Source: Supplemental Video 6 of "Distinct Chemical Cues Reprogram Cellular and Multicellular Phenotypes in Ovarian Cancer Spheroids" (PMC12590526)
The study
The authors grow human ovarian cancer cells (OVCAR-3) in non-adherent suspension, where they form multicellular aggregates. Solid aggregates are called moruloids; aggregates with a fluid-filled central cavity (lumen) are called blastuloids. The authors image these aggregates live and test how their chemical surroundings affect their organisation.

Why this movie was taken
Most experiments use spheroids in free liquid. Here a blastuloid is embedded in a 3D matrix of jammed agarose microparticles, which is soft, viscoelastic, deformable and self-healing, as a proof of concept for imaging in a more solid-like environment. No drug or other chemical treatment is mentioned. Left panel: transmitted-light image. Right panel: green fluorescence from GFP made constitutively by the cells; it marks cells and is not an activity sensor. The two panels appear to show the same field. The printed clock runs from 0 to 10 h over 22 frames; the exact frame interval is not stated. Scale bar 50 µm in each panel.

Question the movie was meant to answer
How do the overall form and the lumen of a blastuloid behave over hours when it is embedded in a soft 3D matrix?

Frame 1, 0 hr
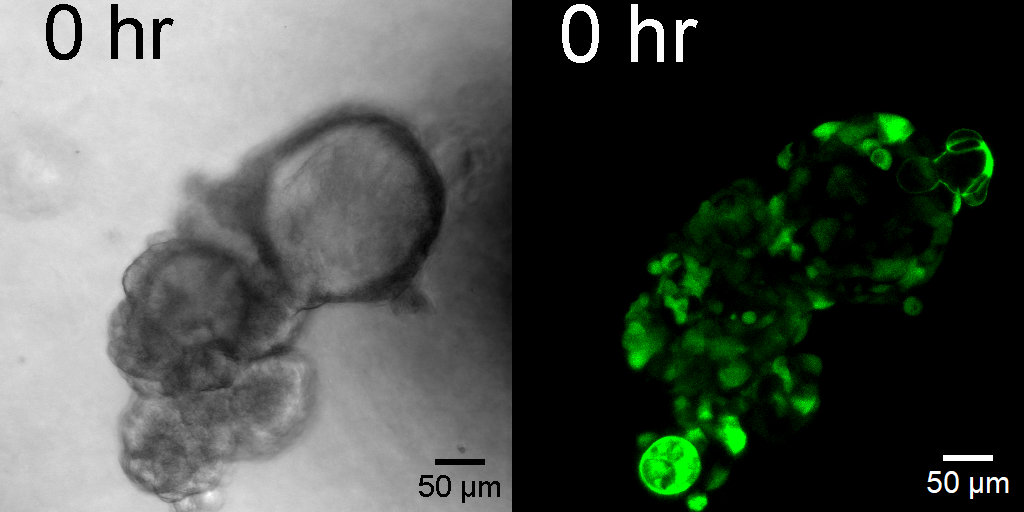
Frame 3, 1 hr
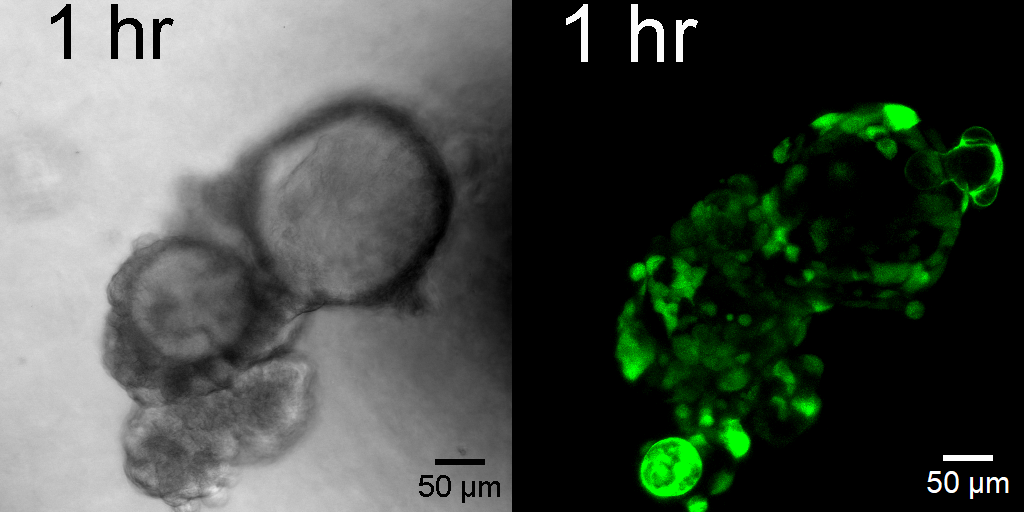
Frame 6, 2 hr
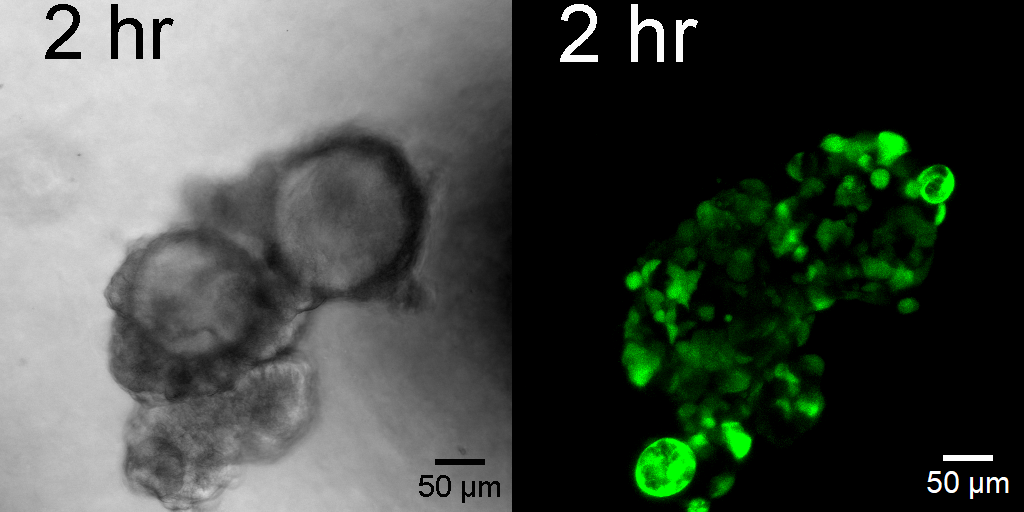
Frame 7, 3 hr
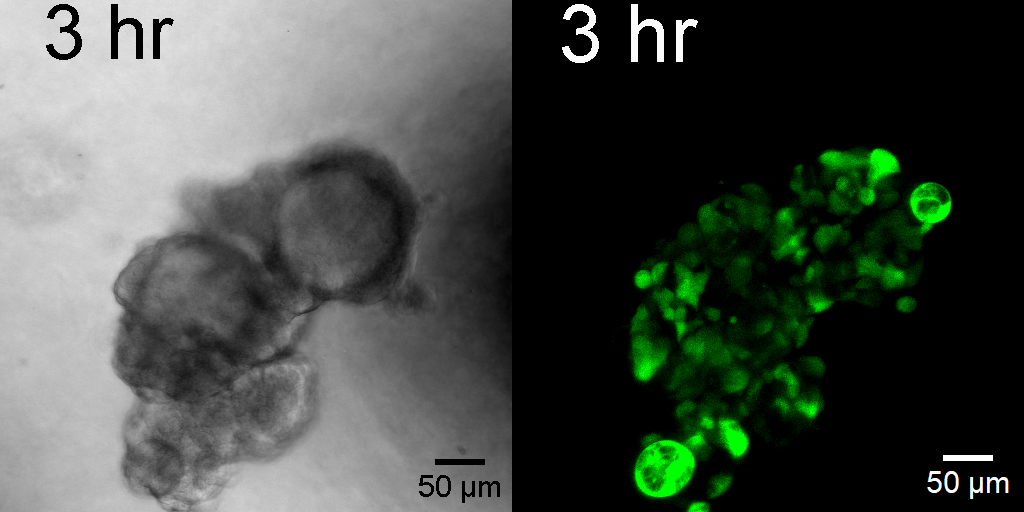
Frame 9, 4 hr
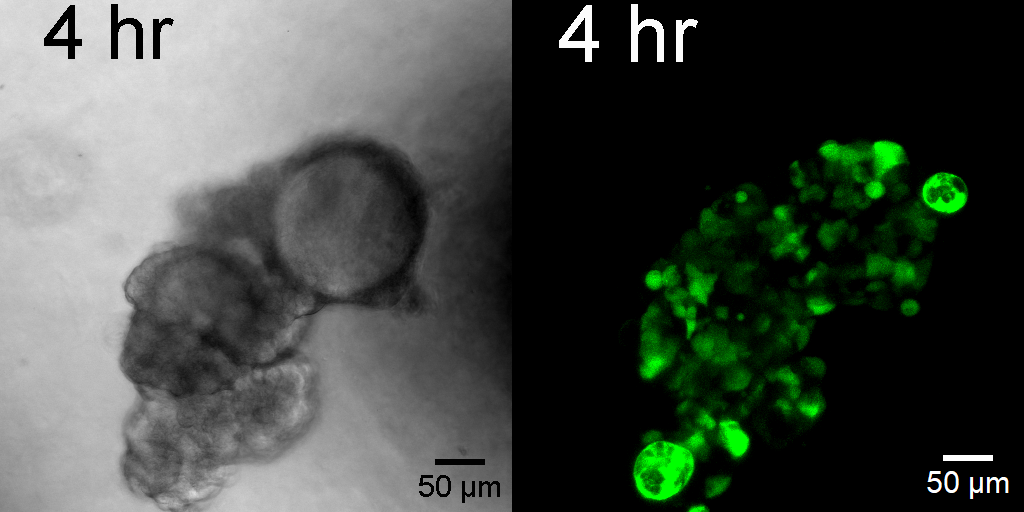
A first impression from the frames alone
A multi-chambered vacuolated body that seems to straddle the wall condenses at the first deflation and vanishes at the full collapse: possible weak point or valve. Seen: in frames 1-5 several thin GFP-lined bubbles sit at the wall, one projected on the lumen side of the rim and others outside it. Between frames 5 and 6, as the lumen loses about a fifth of its diameter, the bubbles become one compact, thick-rimmed body. That body rounds up and shows changing vacuoles in frames 7-9, then is gone at frame 10, when the lumen collapses into a folded lobe. The main lobe then refills and shows no further abrupt collapse through frame 22. Inference: a giant vacuolated cell or cell group may span the wall with chambers mechanically or hydraulically coupled to the lumen, acting as a pressure-relief or weak site. Its loss could cause the collapse, and closure by ordinary wall cells could leave a sturdier wall. Alternatively, the shells were only stretched and released passively, and the body was thrown off or left focus during the collapse. Two coincidences in one aggregate do not establish cause.

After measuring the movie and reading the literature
Hollow wall-straddling body shrinks as tumour cavity deflates
In one hollow ovarian-cancer cell cluster, a single foam-like body lodged across the wall shrank sharply in the same half hour that the cavity first deflated and was gone by the later collapse, but nothing shows that it was a valve or that losing it caused the collapse.

The tests that would show cause (a lumen tracer, minute-scale z-stacks, ablation, counts over many spheroids) could not be run here. What follows concerns one body in one aggregate.

A blastuloid is a hollow ball of cells around fluid. The larger lobe in this movie carries an odd structure at its outer right edge: several thin GFP-lined chambers, most outside the wall, one projecting over the lumen, joined by a waist at the wall. It fills a gap between ordinary wall cells in this section. A hugely vacuolated cell or small group is the likely identity, by inference.

Between frames 5 and 6 the fitted lumen rim shrinks 19% in radius, and the part of the body outside it loses 60% of its area. In-plane GFP changes only 6% while the dim fraction falls from 0.66 to 0.20. Fluid loss with cytoplasm kept is the simplest reading, but saturation, a single plane and a shape change in depth all limit it. A second vacuolated ball elsewhere changes by 3%, so a field-wide focus or display change is not the cause.

The coupling is not tight. From frame 6 to 7 the body grows 13% while the rim keeps shrinking, and in frames 3-5 it grows while the rim falls slightly.

From frame 7 the body sits outside the rim, while the lumen radius recovers from 66 to 76 px by frame 9. The wall was therefore holding fluid before the second collapse, which argues against the body being its plug. The rim also retreats inward, so active extrusion is not shown. At frame 10 the lobe folds and the body is gone, leaving specks. Shedding, leaving the plane and lysis are not separated.

Lumens in Videos 1 and 2 collapse with no comparable body recognised, and the second lobe here darkens without one being lost. Such a body does not seem to be required. The claim of a sturdier wall fails: the paper's traces show stable phases lasting hours.

Thin-shelled balls occur in 2 of 5 other movies; the full sequence in 0 of 5. The source passages, Fig. 1, SI Fig. 1 and SI captions that I read do not mention it; Figs 2-6 were not opened. Nearest papers opened are PMC8358442 for lumen cycling and PMC11542918 for giant vacuoles.

Conclusion: the observation is real; a link to the first deflation is suggestive from one coincidence; valve, weak point and sturdier wall are untested or unsupported.

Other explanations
1. Relief site or valve, with fluid leaving through or beside the body at the first deflation: about 10%. For: it lies across the wall and shrinks in the same interval. Against: no tracer; order unresolved; deflation continues from frame 6 to 7 while the body grows; other lumens deflate without one; for the second collapse the body was already outside a refilling lumen.

2. Passive stretch and recoil, or shape change in depth or tilt out of section, with little fluid loss: about 20%. For: a single plane, so volume was not measured. Against: closed fluid-filled chambers cannot lose volume by recoil alone, and the dim fraction fell from 0.66 to 0.20.

3. A swollen, dying cell being expelled, independent of lumen pressure: about 10%. For: vacuoles, loss, specks afterwards. Against: bright GFP retained through frame 9; timing with deflation.

Fate after frame 10 is undecided between detachment, leaving the plane and lysis; I favour the first two, without a test.

Sturdier wall after loss: not supported. The paper's traces show stable phases of several hours, so about 6 h without a collapse is unremarkable.

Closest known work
PMC12590526 (source, opened in part): same lumen collapse and recovery, with fluorescein lost on collapse; no description of this body or a local exit site in what I read.

PMC8358442 (opened, keyword passages): nearest for the lumen cycle; OVCAR3 and other blastuloids with temporal fluctuations in lumen size; no vacuolated wall body in passages read.

PMC11542918 (opened, keyword passages): nearest for the cell; giant vacuole filling most of a matrix-detached mammary epithelial cell after actin disruption. Differs: drug-induced single cells, no lumen wall.

PMC8664257 (search opening only): Hydra spheroid inflation-deflation and tissue stretch. PMC12807866 (search opening only): epithelial permeability lowers lumen pressure in pancreatic organoids, tissue-wide.

Left as new: one vacuolated body across a blastuloid wall that shrinks in the interval of lumen deflation and is later lost.

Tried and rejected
Whole-field display or focus change for frames 5-6: rejected, since the lower vacuolated ball changed 3%. Bleaching as the cause of disappearance: rejected, since that ball's GFP fell only from 646,454 to 617,687 between frames 9 and 10. Search for the body elsewhere in frames 10-22: a check lists bright objects by position only, without tracking; none was clearly the missing body. Body as plug for the second collapse: disfavoured by refilling in frames 7-9. Sturdier wall: not supported and not testable here. Lobe 2 brightness: fixed box under uneven light, only a rough guide. Chance calculation for coincident events: not used, because the events were picked after viewing. Continuous size coupling between body and lumen: went against it in frames 3-5 and 6-7.

